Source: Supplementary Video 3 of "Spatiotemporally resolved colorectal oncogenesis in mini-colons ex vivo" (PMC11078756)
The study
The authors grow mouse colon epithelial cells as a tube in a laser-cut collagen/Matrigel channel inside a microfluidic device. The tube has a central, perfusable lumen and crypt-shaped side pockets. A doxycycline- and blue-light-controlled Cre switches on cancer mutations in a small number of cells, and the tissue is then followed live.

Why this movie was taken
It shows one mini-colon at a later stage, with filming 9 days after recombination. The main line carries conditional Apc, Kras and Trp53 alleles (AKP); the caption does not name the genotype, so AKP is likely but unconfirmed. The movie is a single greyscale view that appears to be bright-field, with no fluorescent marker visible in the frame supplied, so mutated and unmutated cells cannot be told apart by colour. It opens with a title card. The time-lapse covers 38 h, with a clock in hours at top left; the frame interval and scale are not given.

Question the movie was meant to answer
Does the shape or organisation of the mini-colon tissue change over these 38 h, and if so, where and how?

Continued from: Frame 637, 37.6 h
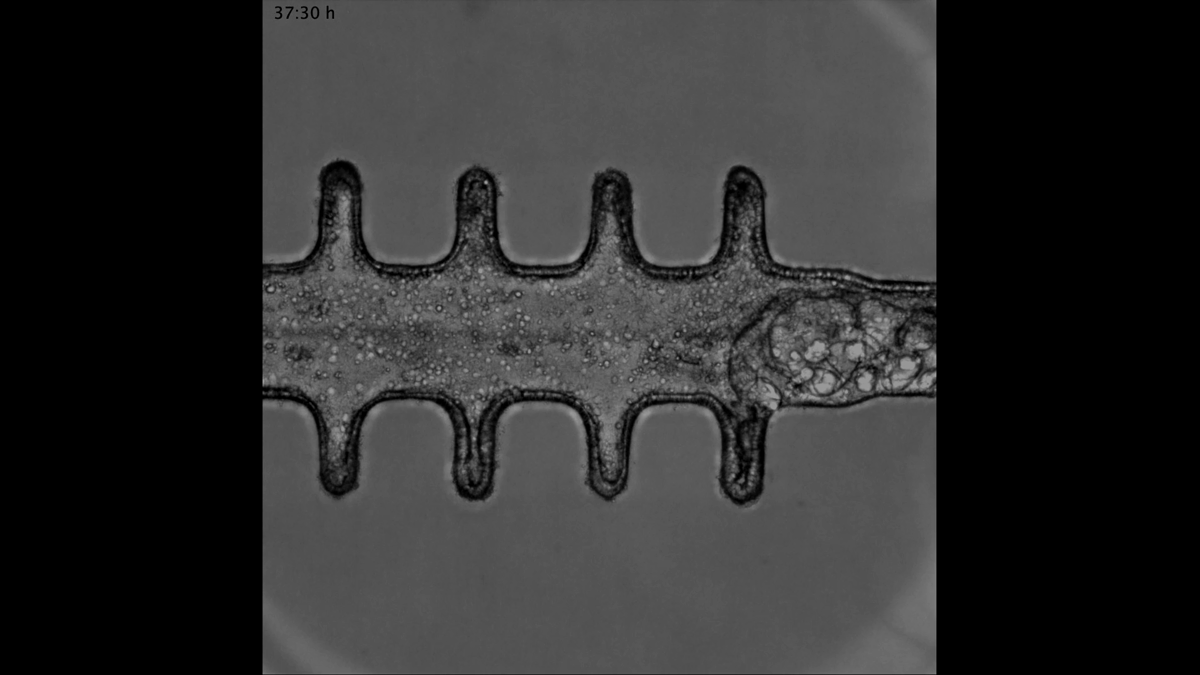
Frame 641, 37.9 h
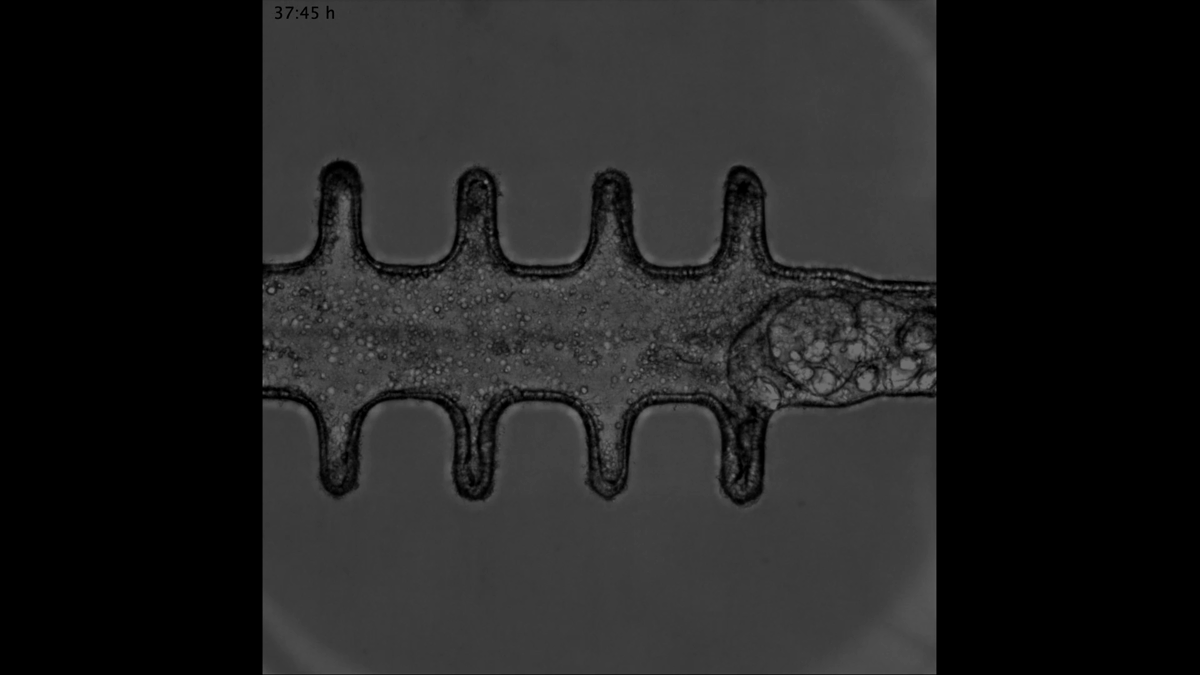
The epithelium and dome keep their overall form as the film's clock moves from 37:30 to 37:45, while a compartment deeper in the dome, away from the crypts, looks rounder and more completely outlined. Fluid pressure may be tensing its wall, but one step cannot exclude a focus shift. The border around the grainy region persists again, further favouring a real partition, and the main vacuoles neither fuse nor collapse.

Loose material still drifts away from the dome. The clump between the second and third crypt pairs moves slightly, while the dark patches near the first pair shift farther or lose their former outlines, so the uneven drift continues.

After nearly 38 h, the main lasting change is local: the dome has filled most of the lumen at its site and reached over the mouth of the fourth crypt. The crypts have thinned by about a sixth since 01:30 but keep their finger shape, and no gel invasion is visible. Repeated fluid redistribution plus added tissue best fits a cystic tumour growing inward, though cell division and mutant identity remain unshown.

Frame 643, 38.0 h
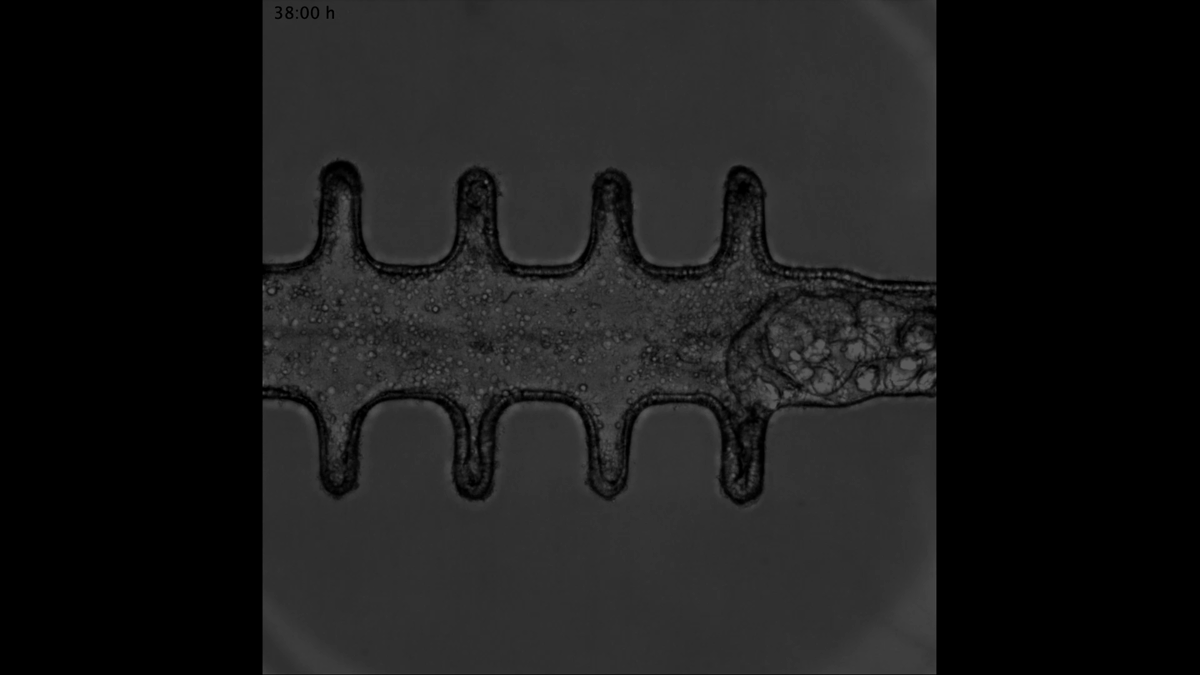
The epithelium and dome end the film with their shapes holding, as the clock moves from 37:45 to 38:00. The dome's front stays over the mouth of the fourth crypt, and its vacuoles and the rounded compartment deeper inside persist, so no new swelling or collapse is visible.

The clump between the second and third crypt pairs moves away from the dome again and is now close to the second pair. Near the first pair, one dark clump is no longer distinct, probably because it has left the field or dispersed, while several small round bodies stay in place. The clumps therefore lie in moving fluid, and the stationary bodies are probably settled on the lining or are cells within it.

Over 38 h the tissue therefore changes shape mainly at one site, by inward growth and swelling beyond the last crypts. A cystic tumour remains the best explanation, with dividing mutant cells still to be shown. Narrow crypts and an intact gel-side wall give no sign of invasion in this view.

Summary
The mini-colon is a tube of colon epithelium whose crypts open into a fluid-filled lumen that carries away shed material. Over 38 h on the film's clock its main change is one dome on the wall beyond the last crypt pair.

The dome began to rise within the first hour and stood about a third higher than at 01:30 by 06:00. Between 06:15 and 06:45 it abruptly lost about two-thirds of that gain, so much of the rise was probably fluid in a closed cavity that leaked. Its front then advanced along the tube steadily, by about 0.4 of a crypt spacing up to 38:00, and passed over the mouth of the fourth crypt. Inside, neighbouring cavities probably merged between 21:00 and 23:30 into one vacuole, which rounded up by 26:00 and was crowded and subdivided from about 32:00, although its side walls could be followed to the end.

Luminal clumps first drifted toward the dome, stalled at about 04:00, and moved away from it from about 05:00. Two pulses, by 28:00 and 30:45, cleared loose material, widened the tube slightly and briefly pushed the dome back, probably as perfusion flushes. Inward tumour growth combined with fluid redistribution fits best.

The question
Yes, the tissue changes shape, mainly at one site. At 00:30 the dome is a low mound on one wall beyond the last crypts. At 10:15 it is taller, and at 34:30 and 38:00 it nearly spans the lumen, reaches over the fourth crypt's mouth and extends out of view away from the crypts. Its interior also changes from a few vesicles to many partitioned cavities. A weaker change affects the whole tissue: the crypts thin by about a sixth, mostly in the first day, and the tube narrows by 3-4%. This is probably a loss of luminal pressure, since both pulses partly reverse it, and crypts also thin in another mini-colon of this study filmed from day 5. No invasion of the gel is visible.

The movie answers where and how the shape changes clearly, but only partly what drives it: division, mutant identity and genotype are not shown, and swelling contributes to an unknown extent.

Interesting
1. The dome swelled over about 5 h and partly deflated within half an hour. Ion-driven fluid secretion followed by leakage could explain this; gut organoids swell and can collapse in this way (PMC5101536). I am confident of the size changes, less so of the cause. Blocking CFTR and following a fluorescent dextran in the lumen would test secretion and leakage.

2. The mass is attached to the tube wall outside the crypts in view and expands into the lumen rather than the gel. After the collapse its front kept advancing and recovered after each pulse, which favours added tissue. Mutant cells may grow without a crypt niche, or the gel may simply resist them more than fluid does. The location is clear; the origin is unknown because filming began late. Lineage labelling from recombination onward, in gels of different stiffness, would separate these.

3. Small cavities appeared to merge into one vacuole that was later subdivided. In pancreatic cancer organoids, small lumens swell by fluid intake and fuse (PMC11269295), and later ingrowth of epithelium or cells could explain the subdivision, but overlap in depth could mimic both; my confidence is moderate. Three-dimensional live imaging with membrane, nuclear and apical markers, plus EdU for division, would test it.

4. As the dome neared the opposite wall, luminal drift stalled and reversed, and material farther from the dome moved faster. A tumour that nearly blocks its end of the tube could cause this, with fluid leaving by the other end. The reversal is clear, the cause is a guess. Tracking beads in the lumen with perfusion pressure recorded would test it.

